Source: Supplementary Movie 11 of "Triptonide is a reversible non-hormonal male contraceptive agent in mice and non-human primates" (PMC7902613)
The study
The authors give triptonide, a compound purified from the Chinese herb Tripterygium wilfordii, by mouth to adult male mice and cynomolgus monkeys, and test what it does to sperm and male fertility during dosing and after dosing stops.

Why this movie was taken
It belongs to the part of the study on what happens after treatment ends. The sperm come from the epididymis of C57BL/6J male mice that received one oral dose of triptonide per day (0.8 mg/kg body weight) for 3 months, followed by 3 weeks without the drug. Companion movies show sperm from vehicle-treated mice, from mice still on the drug, and from mice taken off it after a shorter treatment. This is a single greyscale panel of sperm in fluid, apparently transmitted light (the exact optics are not stated). No fluorescent marker or colour code is described. No clock or scale bar is visible in the two frames checked; the frame interval and scale are not given.

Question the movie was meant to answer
What do the shape and movement of these sperm look like 3 weeks after a 3-month treatment was stopped?

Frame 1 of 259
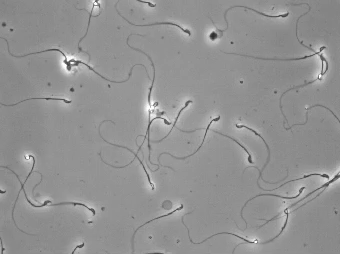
These are mouse sperm taken from the epididymis, each a cell stripped down to deliver DNA. A sickle-shaped head carries the nucleus and acrosome, a neck couples it to the tail, a thicker midpiece holds the mitochondria, and a long principal piece tapers to the tip. Dynein motors slide the axoneme's microtubules to bend the tail, and thrust also depends on a sound head-to-tail connection. Spermatids build this form in the testis, and the epididymis then matures it for swimming. Mouse spermatogenesis takes about five weeks and epididymal transit roughly one to two, so sperm collected after 3 drug-free weeks were probably still spermatids when dosing stopped. The movie therefore asks whether cells that finished development without triptonide are built and swim normally.

Most sperm here look well formed: hooked heads sit at the front of extended, full-length tails, and many flagella hold smooth curves or S-bends compatible with beating. A minority are sharply bent near the head, which could be residual deformity, a normal bend or a tilted view. Small swellings on some midpieces may be retained cytoplasmic droplets. Several sperm meet at their heads in clumps, probably agglutinated or stuck to debris. One still cannot show motility.

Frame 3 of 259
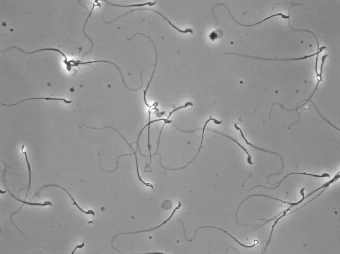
Most of these sperm are motile: their flagella actively bend and re-bend within two frame intervals. Along several tails the curvature reverses, and in the sperm right of centre a bend shifts away from the head toward the tip. This is what dynein-driven sliding produces when it switches between opposite sides of the axoneme, so in these cells the motors, their ATP supply and the axoneme are working.

Heads rock and pivot but scarcely advance. Probably many are held to the glass or to one another, or the interval is too short for much travel, so progressive swimming cannot yet be judged. A few sperm keep fixed tails, including a nearly straight one at the left edge, and are probably immotile or dead.

The sharp bends near the head were partly beat phases: one hooked sperm at lower left straightens, while another at lower right bends more tightly. Such bends alone therefore do not indicate deformity.

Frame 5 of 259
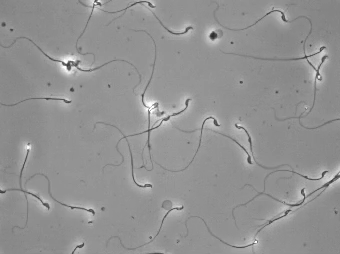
The beating flagella are passing bends from head toward tip, the travelling wave that pushes a free sperm forward. In the central sperm, the strong arch in the midpiece opens until the front of the tail is nearly straight, and sharper curves now lie farther along the thin tail. In the lower-left hooked sperm, the bend near the neck flattens as a tighter bend forms beyond the midpiece. Dynein activity is therefore probably switching in sequence along the axoneme. Heads pivot but stay put, which fits anchoring to the glass, although the interval is still short.

In the cluster at left, the heads stay joined while the tails change shape separately, so clumping has not stopped these motors.

The swelling on the lower-left sperm keeps its place on the midpiece as the tail moves, supporting a cytoplasmic droplet, common in epididymal sperm. A few tails remain fixed, including the long one at upper right, so motility is not universal.

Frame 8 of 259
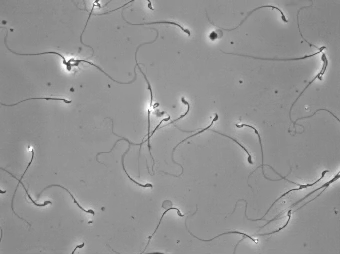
The motile sperm are now switching their tails to the opposite bend, the second half of a two-sided beat. In the central sperm, the arched midpiece straightens and then curves the other way, swinging the hooked head, while tight bends gather in the thin end of the tail. The front of the tail also reverses in the upper-middle sperm and in one at lower left. This suggests that dynein on both sides of the axoneme takes its turn, without locking the tail in one bend.

These strokes bring most cells little advance: heads rock and turn about nearly the same points, strengthening the case for tethering to glass or neighbours. Swimming speed still cannot be judged.

Three whole sperm (far left, right of centre, upper right) hold almost unchanged curves throughout, and so do a sperm cut off by the lower edge of the field and the straight tails bundled at lower right. The hooked heads and extended tails of the three show that normal-looking form does not guarantee motility; they may be dead or quiescent, and this need not be a drug effect.

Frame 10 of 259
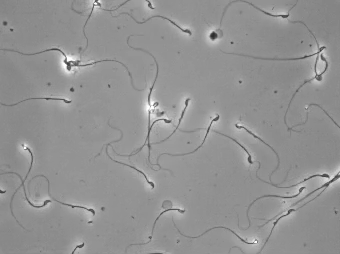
The beating sperm are carrying bends out of the midpiece and into the principal piece, probably as dynein activity passes in sequence along the axoneme. The sperm left of centre makes this clearest: its deep midpiece curve opens until the front is nearly straight, while a tighter bend forms farther along the tail and the head pivots. The lower-left sperm with a midpiece swelling likewise straightens in front as its broad arch moves back and curls tighter, fitting a thinner, more flexible distal tail. This cell has already finished almost two beats, one about every five frames, while most of its neighbours have finished one.

In the small central group, one sperm relaxes its neck bend while its neighbour starts a new one, so each keeps its own rhythm. At lower right, what resembled a swelling on a midpiece separates as a second sperm's head, so not every such thickening is a cytoplasmic droplet.

Most heads still turn in place, and the three quiescent sperm remain still. The far-left sperm is the first exception: back at the phase of its stroke seen in the first frame, it lies about a tenth of its length farther forward, so its beat has begun to produce progressive swimming.

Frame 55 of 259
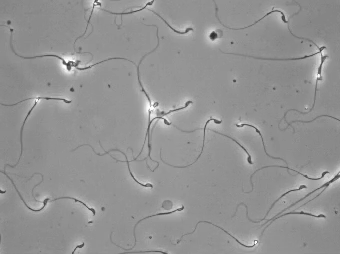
At least two of these sperm now show sustained head-first travel, so the beat of cells collected after drug withdrawal can drive swimming. The sperm at the far left has advanced about half its own length since the start, its head swinging side to side as bends pass down the tail, and now meets the midpiece of the quiescent sperm ahead. The lower-right sperm barely gained ground until about frame 37, while its head lay against the bundled tails. It then moved off at about a tenth of its length per beat, so it was probably held briefly by contact and worked itself free. Mouse sperm are known to attach loosely and transiently to surfaces and to other cells (PMC4354980).

Most other motile sperm still beat with broad, two-sided bends while their heads pivot around the same points. Since unrestrained neighbours advance, these are probably held by glass or other sperm rather than lacking thrust, though a weak or asymmetric beat remains possible. Their continued beating implies that mitochondria and glycolysis are still supplying dynein with ATP.

The three quiescent sperm keep their old curves, so they probably had not merely paused between beats.

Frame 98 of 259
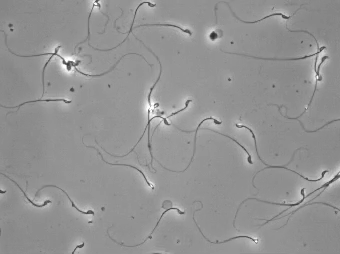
The free sperm keep swimming, which confirms that these post-treatment cells can turn a repeated beat into net travel. The far-left swimmer has crossed the quiescent sperm, gained about another half of its own length and is now passing its head over a tail beside the head cluster. Its advance is steady at roughly a tenth of a body length per beat, as expected for a flagellum in viscous fluid, where there is no coasting and progress comes only from the one-way travel of the bending wave. The lower-right swimmer has pushed its head out of view.

The anchored sperm repeat nearly the same shapes, most of them every eight to nine and a half frames, though the lower-left sperm with the midpiece swelling beats every five. Neighbours in one medium can therefore run their axonemes at clearly different rates. In the left cluster, the free tail sends a full bend wave down its length and returns to its starting curve, so dynein switching remains regular and the ATP supply has not visibly faltered. Their heads still turn in place, supporting tethering.

The three quiescent sperm remain unbeating, so the population is mixed.

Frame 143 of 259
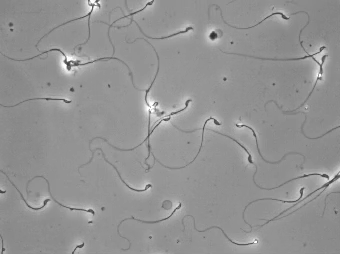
The free sperm have kept their thrust over several more beats. The swimmer that was passing beside the left head cluster did not get caught there. It has gone on by about another half of its length, and its side-to-side stroke now sweeps its head into the next group, at the upper edge of the field. It covered about a tenth of its length in the latest beat, its usual gain, so contact has not slowed it so far. The lower-right swimmer has carried all but the thin end of its tail out of view.

The anchored sperm still repeat a two-sided beat, most of them every eight to nine and a half frames and the fast lower-left cell every five, with bends reaching the thin end of the tail, so dynein switching and ATP supply show no visible fatigue. Midpiece swellings on the lower-left and upper-central sperm ride with their bending tails, supporting cytoplasmic droplets rather than debris.

The quiescent far-left sperm kept its place and curve after the swimmer crossed it, so it is probably stuck down as well as inactive. The other two quiescent sperm are also unchanged.

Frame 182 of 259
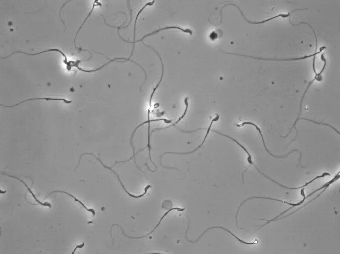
The freest sperm keep making headway, and one has now swum past the group it met. By about frame 160 its midpiece had passed behind that group's heads and emerged on the far side; now its head and midpiece are out of view and only thin tail remains at the upper-left edge. It crossed three sets of neighbours without being captured. The lower-right swimmer has left entirely.

The tethered sperm still complete regular two-sided beats. In the central one, the strong bend near the head reverses within about two frames while the older bend runs toward the tip. Regular dynein switching and fuel supply therefore persist.

In the central group, one sperm keeps a straight, rod-like front tail that ends in a swelling, while the thin tail beyond is folded back like a hairpin and shifts from frame to frame, as it has since the first frames. The swelling lies nearly twice as far from the visible end of the rod as the droplets on neighbouring sperm lie from their heads, so its identity is uncertain. The movement could be a beat limited to the distal tail, or passive movement driven by its neighbours. Hairpin mouse sperm with a still midpiece and a motile principal piece are known from Odf4 mutants (PMC9941515).

The three quiescent sperm remain unchanged, so recovery of form and motility, if earlier impaired, is not uniform.

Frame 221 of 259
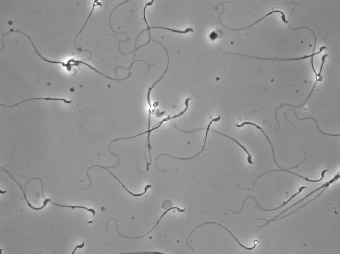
The anchored sperm keep beating with undiminished amplitude, so dynein switching and ATP supply have held up over several more cycles. Each keeps its own timing: the central one tightens its neck bend over a few frames, then opens to nearly straight, completing the beat in about nine frames, while its neighbour peaks a few frames earlier and the cluster's right-hand tail takes nearer eight. Clumping has not synchronised them. Their heads remain near the same points, consistent with tethering, and the swimmer whose tail lingered at the upper-left edge has left.

The central-group sperm with the stiff front tail still moves only its folded distal part. This could be a residual defect, or a fold from osmotic swelling during preparation: wild-type mouse sperm also form hairpins, in more cells as the medium becomes more dilute (PMC9941515). By contrast, the anchored sperm at the upper-left edge is not folded. Its tail swings freely from side to side over a stationary speck, with bends running into the thin end, so it belongs with the beating cells.

The three quiescent sperm are unchanged.

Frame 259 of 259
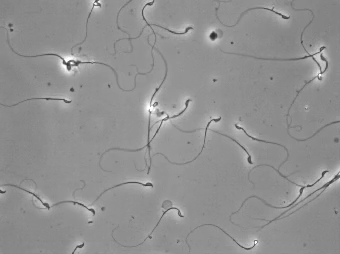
The anchored sperm are still beating at full amplitude at the end, so their dynein motors and fuel supply have lasted throughout the recording. In the central sperm the stroke is uneven: the neck bend tightens over several frames, snaps open within about two, then re-forms in a cycle of about nine. Such asymmetry is known in mouse sperm and may simply reflect unequal activity of the two sides of the axoneme. The sperm left of centre has slowly turned by roughly 40° about its fixed head, fitting a cell pushed round its attachment point by a lopsided beat; tethered mouse sperm often rotate in this way (PMC4354980).

Heads still pivot around fixed points. Because free swimmers have left, the sperm now in view over-represent tethered cells and understate progressive motility.

The stiff-fronted sperm stays straight while its folded distal tail changes shape and swings sideways, suggesting some active bending beyond the fold.

The three quiescent sperm, the sperm at the lower edge and the straight tails bundled at lower right have not beaten at any point.

Overall, most sperm look well formed and motile after withdrawal, but the degree of recovery needs the companion movies.

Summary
Each sperm swims when dyneins slide axonemal microtubules in sequence, sending bends from neck to tail tip, fuelled by mitochondrial and glycolytic ATP. No time scale is given, so times are frame numbers.

In frame 1 most sperm have hooked heads and extended tails. By frames 3–10 most flagella bend to both sides, passing curves from midpiece into principal piece, and the far-left sperm has already advanced about a tenth of its length. It keeps that rate per beat, crossing a quiescent sperm by frame 98 and a head cluster soon after, then passing a second group near frame 160; only its tail remains at frame 182. The lower-right sperm hardly moves until about frame 37, then swims off at a similar rate and has left by frame 182.

Most remaining motile sperm pivot about fixed heads, probably tethered to glass or neighbours. Most repeat their stroke every eight to nine and a half frames, and one at lower left about every five, to frame 259 without visible fatigue. Three whole sperm, one at the lower edge and the bundled tails at lower right never beat, and one stiff-fronted sperm moves only its folded distal tail.

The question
Three weeks after a 3-month treatment stopped, most sperm in this field have hooked heads, intact head-tail connections and extended tails (frame 1). Most also beat vigorously with propagating, two-sided bends (frames 1–259). At least two swim progressively. A minority are immotile, and one has a stiff front and folded tail.

The movie answers clearly for general form and beating, but only partly for swimming, since most motile cells are held in place. In the companion movies, sperm from mice still dosed at 3 months mostly lie still, many bent at the head or clumped, while vehicle sperm (4 weeks) also mix beating, tethered, coiled and immotile cells. This field looks much closer to vehicle. One field per condition, without scale or clock, cannot measure the degree of recovery or fertility.

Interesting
1. One sperm keeps a straight front tail while its hairpin-folded distal tail moves (frames 1–259). This could be residual drug damage or osmotic folding during preparation, since wild-type mouse sperm also form hairpins in dilute medium (PMC9941515). I am confident of the stiffness, unsure of its cause. Counting such tails in treated and vehicle sperm across osmolarities, with electron microscopy, would separate these.

2. The three quiescent sperm look well formed yet never beat (frames 1–259). They may be dead, fuel-depleted or signalling-silent; handling is as likely as drug history, and vehicle sperm include still cells too. Viability dye, then cAMP analogue or bicarbonate on living cells, would distinguish these.

3. The central sperm's neck bend tightens slowly and opens within about two frames (frames 221–259), and the sperm left of centre slowly turns about its fixed head. Both may reflect unequal dynein activity on the two sides, or head tethering; I am moderately sure of the asymmetry. High-speed curvature tracing of free and tethered sperm, with calcium altered, would test it.

